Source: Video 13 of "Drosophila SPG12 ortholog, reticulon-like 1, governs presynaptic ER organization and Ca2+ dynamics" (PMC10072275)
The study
Rtnl1 is a reticulon, a protein that shapes tubular endoplasmic reticulum (ER). The authors remove it and test what this does to ER and to calcium in the motor nerve terminals of third-instar Drosophila larvae, in opened, dissected preparations. The cut nerve is drawn into a glass pipette and stimulated electrically.

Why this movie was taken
It shows mitochondrial calcium in a Type Ib motor terminal of an Rtnl1 mutant larva (Rtnl1[18], a CRISPR loss-of-function allele), stimulated at 40 Hz; Video 12 is the wild-type counterpart. Green is CEPIA3mt, a calcium sensor in mitochondria, brighter when calcium rises. Magenta is tdTom::Sec61β, an ER membrane marker. Both are expressed in the motor neuron. One panel, widefield, 10 frames per second, about 50 s; the clock is in seconds and "STIM" marks the stimulation period. Scale bar 10 µm.

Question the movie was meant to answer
Does mitochondrial calcium in the mutant terminal change with nerve stimulation, and if so how, when and for how long?

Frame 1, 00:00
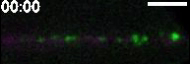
The terminal is at rest: no STIM mark is showing, and its mitochondria set the baseline. This is a Type Ib motor ending, a chain of glutamate-releasing boutons on a larval body-wall muscle. In such boutons, each action potential opens voltage-gated calcium channels at the active zones. The calcium triggers vesicle fusion and is then pumped out across the plasma membrane or into the ER. During sustained firing, mitochondria also take it up through the calcium uniporter, driven by their membrane potential, which buffers the cytosol and can stimulate ATP production.

ER tubules run through the axon and boutons, and where they touch mitochondria they could pass calcium across. Losing Rtnl1 might therefore alter mitochondrial loading, and the 40 Hz train will test whether these mitochondria still respond.

CEPIA3mt has low calcium affinity, yet it already marks discrete mitochondria or small clusters spaced along the terminal, some far brighter than others. That unevenness probably reflects mitochondrial number, sensor amount and focus as much as matrix calcium, so only change from this baseline will be informative. tdTom::Sec61β is faint and patchy along the same line, showing that ER is present, but widefield cannot resolve its tubules or contacts with mitochondria.

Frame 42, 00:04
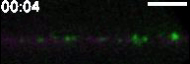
The mutant terminal is still at rest, with no STIM mark, and its mitochondria show no calcium rise. Instead CEPIA3mt fades in every cluster, by roughly a fifth overall, mostly within the first two seconds, and then settles.

A fade shared by bright and dim clusters alike, starting as recording begins, is more likely bleaching or light-adaptation of the sensor than calcium leaving the matrix, although a falling matrix calcium cannot be excluded. The wild-type terminal of Video 12 fades by a similar fraction over the same time, so it is no sign of the mutation. Once it levels off, uptake through the uniporter and extrusion are probably close to balance, as expected when the cut nerve is not being driven and little calcium enters the boutons.

Losing Rtnl1 has produced no obvious spontaneous mitochondrial calcium surges here. The mitochondria keep their positions along the terminal, so a later brightening at these sites could be read as calcium entry rather than arrival of new organelles.

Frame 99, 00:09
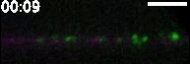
The mutant terminal is still unstimulated, with no STIM mark, and its mitochondria hold their resting calcium. No cluster shows a sustained CEPIA3mt rise above flicker through nine seconds, and the brightest clusters, including the large one at one end of the visible stretch and its neighbouring group, stay in place at nearly the same intensity. The dimmest mitochondria hover close to background, so small calcium changes there would go undetected.

This longer quiet period strengthens the case that, without Rtnl1, resting mitochondria in this terminal do not load calcium in spontaneous bursts large enough for this low-affinity sensor to report. It does not show that ER–mitochondria calcium transfer is normal, because a slow, steady flux balanced by extrusion would look the same. A coordinated rise across several clusters once the nerve is driven could now be attributed to firing with more confidence.

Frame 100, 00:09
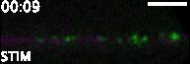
The 40 Hz train has just begun, as the STIM mark now shows, but the mutant's mitochondria have not yet visibly loaded calcium. CEPIA3mt in the brightest clusters and the dimmer ones between them differs from the last resting frame by no more than flicker. The clock still reads nine seconds, so the nerve has been driven for less than a second, and this frame serves as the zero point for timing the response.

If the axon is following the train, an action potential arrives every 25 ms and calcium is probably already building up in the bouton cytosol, which neither marker reports. A mitochondrial lag would be expected: in other cells, MICU proteins keep the uniporter largely closed until cytosolic calcium climbs, and this low-affinity sensor then needs substantial matrix loading. The lack of an immediate rise therefore says nothing yet about a defect caused by losing Rtnl1.

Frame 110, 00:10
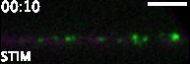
After about a second of 40 Hz drive, the mutant's mitochondria load calcium. CEPIA3mt stays at rest for the first 0.8 s, nominally some 30 action potentials, then climbs within two or three tenths of a second in several clusters at once, reaching about 40% above baseline in the brighter ones. The large end cluster, the larger member of the neighbouring group, the pair farther along and the dim mitochondrion between them all brighten in place. The ER marker does not brighten with them, so a focus change does not explain it.

This is what matrix uptake should look like if the axon is following the train: bouton calcium builds up, passes the level at which the uniporter opens, and enters mitochondria along the terminal almost together. Mouse motor-terminal mitochondria likewise begin to fill only after a run of impulses, reaching half-maximum after about 0.4 s at 50 Hz [PMC9133601]. Losing Rtnl1 therefore does not abolish mitochondrial uptake in this terminal.

The smaller member of the neighbouring group rises by only about a tenth, although it lies just 2.5 µm from a strong responder, so mitochondria sharing one bouton region do not load equally.

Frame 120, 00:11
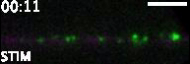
As the two-second train nears its end, nominally some 80 action potentials, the mutant's mitochondria hold a plateau of raised calcium. CEPIA3mt in the brighter responding clusters tops out about 45–50% above rest within some 1.2 s of the train's start and stays there for the rest of the drive, while the mitochondria keep their positions.

A plateau under continued firing probably means that uptake through the uniporter has come into balance with extrusion and with calcium phosphate buffering in the matrix, as proposed for mouse motor terminals [PMC9133601]. Saturation of the sensor is less likely, because its affinity is low.

Loading is uneven. The dim mitochondrion between the pair and the neighbouring group gains about 60%, the large end cluster about 50%, and the two members of the pair roughly 25% and 55%. The smaller spot of the neighbouring group gains only about 10%. Bouton calcium, membrane potential, uniporter content and ER contacts could each differ between neighbours, but neither marker reports them. The response does make axonal failure unlikely.

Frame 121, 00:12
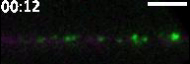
The 40 Hz drive has just stopped, as the STIM mark is gone after about two seconds and nominally some 80 action potentials, but the mutant's mitochondria are still loaded. CEPIA3mt in the large end cluster, the larger neighbouring spot, the pair and the dim mitochondrion between them remains at its plateau, roughly 45% above rest, with no drop as the stimulus ends.

Bouton calcium is now probably being cleared by plasma-membrane and ER pumps. The matrix signal outlasts the drive because mitochondrial extrusion is slow: in mouse motor terminals mitochondrial calcium falls with a half-time of many seconds after a train [PMC9133601]. The smaller neighbouring spot stays only slightly above rest, so the unequal loading seen during the train persists.

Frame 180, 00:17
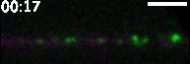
In the five to six seconds after the train, the mutant's mitochondria give up part of their calcium load and then hold the rest. CEPIA3mt in the brighter responders slips from about 45% above rest to about 30%, mostly within the first three to four seconds, and then levels off well above its resting level. The smaller neighbouring spot, which had risen by about a tenth, is back at rest.

Matrix calcium is probably leaving through exchange carriers as the cytosolic supply falls. The early drop and later shelf suggest that extrusion soon meets a new near-balance, perhaps supported by residual bouton calcium, release from the ER, or calcium phosphate dissolving back in the matrix. None of these is reported here, and slight sensor bleaching would also lower the signal.

No second wave of uptake appears over this window, so the loading belongs to the train itself.

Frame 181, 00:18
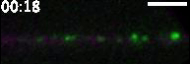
The mutant's mitochondria still hold raised calcium about six seconds after the train. CEPIA3mt in the large end cluster and the larger neighbouring spot is about as bright as a second ago, roughly 30% above its pre-train level. Dimming in one half of the pair is uneven and within flicker, so it shows neither renewed uptake nor a sudden release.

Mitochondria and ER shift sideways together by roughly 0.4 µm from one frame to the next, keeping their spacing along the terminal. Microtubule transport would move organelles individually along the axis, so this shared displacement is probably movement or vibration of the preparation. It comes well after the STIM mark disappeared, so it is not part of the response to the nerve, and the small focus changes it may bring make minor brightness differences here less trustworthy as calcium signals.

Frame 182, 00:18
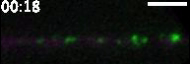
The mutant's mitochondria keep their calcium load within this same second, about six seconds after the train. CEPIA3mt in the large end cluster is essentially unchanged and remains clearly above its resting level. Its neighbouring group and the pair farther along look slightly sharper and more even, but other dim mitochondria do not brighten with them, so this is not a fresh wave of uptake.

The whole chain shifts together again, back across the terminal's axis by roughly 0.4 µm in a tenth of a second, with spacing along it preserved. Moving tissue probably changes which mitochondria lie in focus, which can account for these small brightness differences. The half of the pair that had dimmed is partly restored, too quickly for slow calcium extrusion to have been the cause.

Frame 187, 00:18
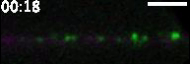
The mutant's mitochondria hold their raised calcium through this half second, still about six seconds after the train. CEPIA3mt in the large end cluster stays about 30% above its pre-train level throughout. The pair farther along and the smaller member of the neighbouring group vary as much between consecutive frames as across the interval, so extrusion, if it continues, is too slow to see in half a second.

The whole chain jumps back and forth across its axis by roughly 0.2 to 0.4 µm, reversing almost every tenth of a second and keeping its spacing. A shared, rapidly alternating shift is more likely vibration of the preparation or microscope than drift, though fine muscle twitching cannot be excluded. Either way, it carries mitochondria and ER passively, and says nothing about organelle transport.

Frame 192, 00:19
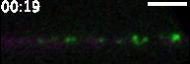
The mutant's mitochondria remain loaded about seven seconds after the train, with CEPIA3mt in the responding clusters still nearly 30% above its pre-train level and hardly changed over this half second. The pair farther along looks more even, and the faint mitochondrion beside the end cluster comes and goes, but neither change exceeds frame-to-frame flicker. The shared jitter across the terminal continues, so slight focus changes are enough to explain these differences.

In the neighbouring group, faint CEPIA3mt links the two bright spots in a V. Because it appears and fades as the terminal jitters, it is probably an adjoining mitochondrion, or part of the same one, moving through focus rather than newly loaded with calcium or undergoing fusion. If all three were one continuous matrix, the two spots should have shared the calcium load. The larger has kept its gain while the smaller is back at rest, so they are probably separate mitochondria.

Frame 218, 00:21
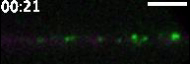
The mutant's mitochondria stay loaded with calcium through about ten seconds after the train. CEPIA3mt in the responding clusters stays on its shelf, a little over a quarter above the pre-train level and slipping only slightly, so the matrix is losing calcium slowly if at all. The smaller neighbouring spot stays at or just below its resting level, and the dimmest mitochondria brighten and fade out of step, within flicker.

The faint link between the two spots of the neighbouring group weakens, partly returns and weakens again while the spots stay in place, which fits material moving through focus and argues against fusion or fission.

A load that outlasts a two-second train several-fold could keep stimulating mitochondrial ATP production after firing ends, or leak back and keep bouton calcium slightly raised. Neither is measured here.

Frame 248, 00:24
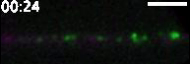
The mutant's mitochondria still hold calcium about thirteen seconds after the train, with CEPIA3mt in the responding clusters roughly a quarter above its pre-train level. The slow fall since the train has almost stopped, so uptake and extrusion are probably near balance at this raised level.

The chain drifts sideways by about 0.3 µm early in this stretch and partly back, and the ER marker dims by about 5%, so the terminal has probably moved slightly out of focus. The true matrix calcium may therefore have fallen even less than the signal suggests. In the neighbouring group, the smaller spot dims briefly in the last half second while the larger holds, a difference within flicker and too small to mean calcium passing between them.

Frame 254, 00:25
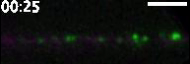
The mutant's mitochondria show no new calcium uptake or release in this half second, about thirteen seconds after the train. CEPIA3mt in the responding clusters stays about a quarter above its pre-train level, while the dim mitochondria brighten and fade from one frame to the next without a common direction.

In the neighbouring group, the smaller spot recovers from its brief dimming. A reversal within tenths of a second fits focus or noise better than calcium movement, because these mitochondria have otherwise been losing their load over seconds.

Near the end, the whole chain moves by about 0.4 µm, partly along its own axis. Because its members move together, the tissue or stage probably carries them; motors hauling individual mitochondria would change their spacing.

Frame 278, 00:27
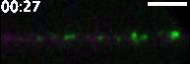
The mutant's mitochondria brighten together about fourteen seconds after the train, but probably through refocusing rather than a second wave of uptake. CEPIA3mt in the responding clusters climbs from about a quarter to some 40% above the pre-train level within a second or so. The smaller neighbouring spot, which hardly took part during the train, rises by about 7%. The ER marker brightens by a tenth or more as well, and the whole chain is displaced along its axis by up to about 0.5 µm before moving back. Calcium entering the matrix would not brighten an ER membrane marker.

The pair farther along blurs into a single short bar in the last frame, during another shared shift of about 0.4 µm, so altered image quality explains it better than fusion.

The persisting load also says something about driving force: most of these mitochondria must have kept enough membrane potential, despite the mutation and dissection, to pull calcium in. A partly depolarised mitochondrion is one possible reason why the smaller neighbouring spot responded so little.

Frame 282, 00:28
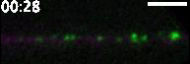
The mutant's mitochondria stay loaded about sixteen seconds after the train. CEPIA3mt in the responding clusters remains roughly 35% above its pre-train level and holds within flicker over this half second. The ER marker also stays slightly brighter than before the recent shift, so part of this level reflects better focus.

The pair farther along, which had blurred into a bar, resolves into two spots again within half a second. Had the two mitochondria fused, they would have needed an equally rapid fission to return to the same arrangement, so altered focus or image quality is more likely. The two also gained different amounts during the train, as expected of separate matrices. The chain shifts together by only about 0.3 µm, and the ER marker is too faint here to say whether tubules have rearranged.

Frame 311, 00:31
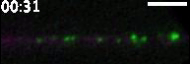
The mutant's mitochondria are still loaded about nineteen seconds after the train. CEPIA3mt in the responding clusters stays about 35% above its pre-train level, with no clear decay over these three seconds. The smaller neighbouring spot stays at its resting level, so the contrast between these neighbours is lasting.

The mitochondria also keep the same order and nearly the same spacing along the terminal as before the train, so most of those visible are probably docked rather than travelling. In other neurons, raised cytosolic calcium can halt moving mitochondria through the adaptor Miro. These were already stationary at rest, so their immobility cannot be credited to the calcium that entered during firing. It does mean that the same organelles can be followed from rest to load, which rules out new arrivals as the source of the brightening.

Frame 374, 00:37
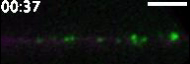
The mutant's mitochondria keep most of their remaining calcium load through about twenty-five seconds after the train. CEPIA3mt in the responding clusters is about 30% above its pre-train level over these six seconds, slightly lower than a few seconds ago, with the small fall shared by the larger clusters. Extrusion is therefore slow, and may be partly matched by continued uptake.

One alternative is that a lasting rise in matrix pH, rather than calcium, keeps the sensor bright, because sensors of this GFP-based family generally brighten as pH rises. A pH change would have to appear 0.8 s into the train, in some mitochondria and hardly at all in a neighbour a few micrometres away. Calcium uptake is the simpler reading, though a pH contribution to the long tail cannot be excluded without a pH sensor.

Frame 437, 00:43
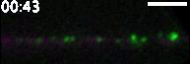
The mutant's mitochondria remain calcium-loaded about thirty-two seconds after the train. CEPIA3mt in the large end cluster, the larger neighbouring spot, the pair and the dim mitochondrion between them stays about a third above its pre-train level, with no further fall over these six seconds. The smaller neighbouring spot remains at rest, and the faintest mitochondria come and go out of step.

Such a long load raises the question of damage, since calcium overload often makes mitochondria swell or lose membrane potential in other cells. Here they keep their places and general form, with no obvious swelling at this resolution, which gives no support to overload. The wild-type terminal of Video 12 also holds a raised CEPIA3mt signal this long, so slow recovery is not peculiar to this mutant. Continuing low-level uptake, perhaps from the ER, or simply weak extrusion could sustain it.

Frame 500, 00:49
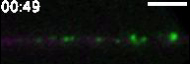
The mutant's mitochondria end the recording still loaded, about thirty-eight seconds after the train. CEPIA3mt in the large end cluster, the larger neighbouring spot, the pair and the dim mitochondrion between them stays about a third above its pre-train level, while the smaller neighbouring spot stays at rest. Slightly better focus, suggested by the ER marker, may flatter these last values, but not enough to account for the whole gain.

So in this terminal, two seconds of 40 Hz drive loaded most of the brighter mitochondria with calcium after a lag of about 0.8 s. The load peaked within the train, dropped by about a third in the following seconds, and then persisted. The uniporter pathway, its driving force and axonal firing therefore all work without Rtnl1. Whether uptake is smaller or slower than normal needs repeated terminals of both genotypes, with a cytosolic calcium signal to show how much calcium was available.

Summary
In a Type Ib motor terminal, action potentials open calcium channels at active zones. Calcium triggers glutamate release and is then pumped out or into the ER. Mitochondria also take it up through the uniporter, driven by their membrane potential, and extrude it slowly.

In this Rtnl1 mutant terminal, CEPIA3mt faded by about a fifth in the first four seconds, probably from sensor bleaching or light-adaptation, then stayed flat until 00:09. The 40 Hz train lasted about two seconds, nominally 80 action potentials. After a lag of about 0.8 s, the responding mitochondria brightened within a few tenths of a second to a plateau some 45–50% above rest. After the train the signal fell to about 25–30% above rest over several seconds, then stayed raised to the end at 00:49. A shared brightening near 00:25 came with movement and a brighter ER marker, so it is probably refocusing rather than a second uptake.

Loading was uneven: one spot of the neighbouring group rose by only about a tenth and was back at rest within a few seconds. Mitochondria kept their order and, within about 0.4 µm, their spacing, apart from shared shifts most obvious around 00:18 and 00:25.

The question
Yes: mitochondrial calcium in the mutant terminal rises with stimulation. The rise begins about 0.8 s into the train, reaches half its height at about 0.9 s and its plateau by about 1.2 s. It outlasts the train by at least 38 s, with only partial recovery. The ER marker stays flat across the rise and the mitochondria stay in place, so neither focus nor new organelles explain it.

The wild-type terminal of Video 12 gives the same kind of response: a rise about 1.1 s into the train to about 60% above rest, with its brightest clusters clipped by the display, and a raised signal to the end. Loss of Rtnl1 therefore does not abolish mitochondrial uptake or its persistence. The mutant rise looks somewhat smaller here, but one terminal per genotype, with widefield haze and display scaling, cannot establish a difference in size or timing. The percentages are of displayed brightness, not calcium concentration.

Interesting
1. Neighbouring mitochondria load very differently: two spots 2.5 µm apart gained about 48% and 10%. They may differ in membrane potential, uniporter content or contact with active zones and ER. The difference is clear, its cause is not. A membrane-potential dye with a cytosolic calcium sensor in the same boutons would test this.

2. The signal falls quickly by about a third and then stays up for over half a minute. Slow extrusion, matrix calcium phosphate, ER supply or a pH change could sustain it. I am confident of the persistence, not the mechanism. Blocking mitochondrial calcium exchange or ER release, with a matrix pH sensor, would separate these.

3. No mitochondrion visibly travels along the terminal in about 50 s, even before stimulation. Most are probably docked, which would fix where calcium is buffered. I am fairly confident for the bright ones, less so for dim ones. Longer recordings of photoactivated mitochondria in mutant and wild-type terminals would test this.

4. The ER marker is strongest at the opposite end from the brightest mitochondrial cluster, where there is little mitochondrial signal. ER supply to mitochondria might therefore vary between boutons. This is tentative, because the marker is faint and widefield blurs it. A split-GFP contact reporter, compared with each mitochondrion's calcium response, could test it.

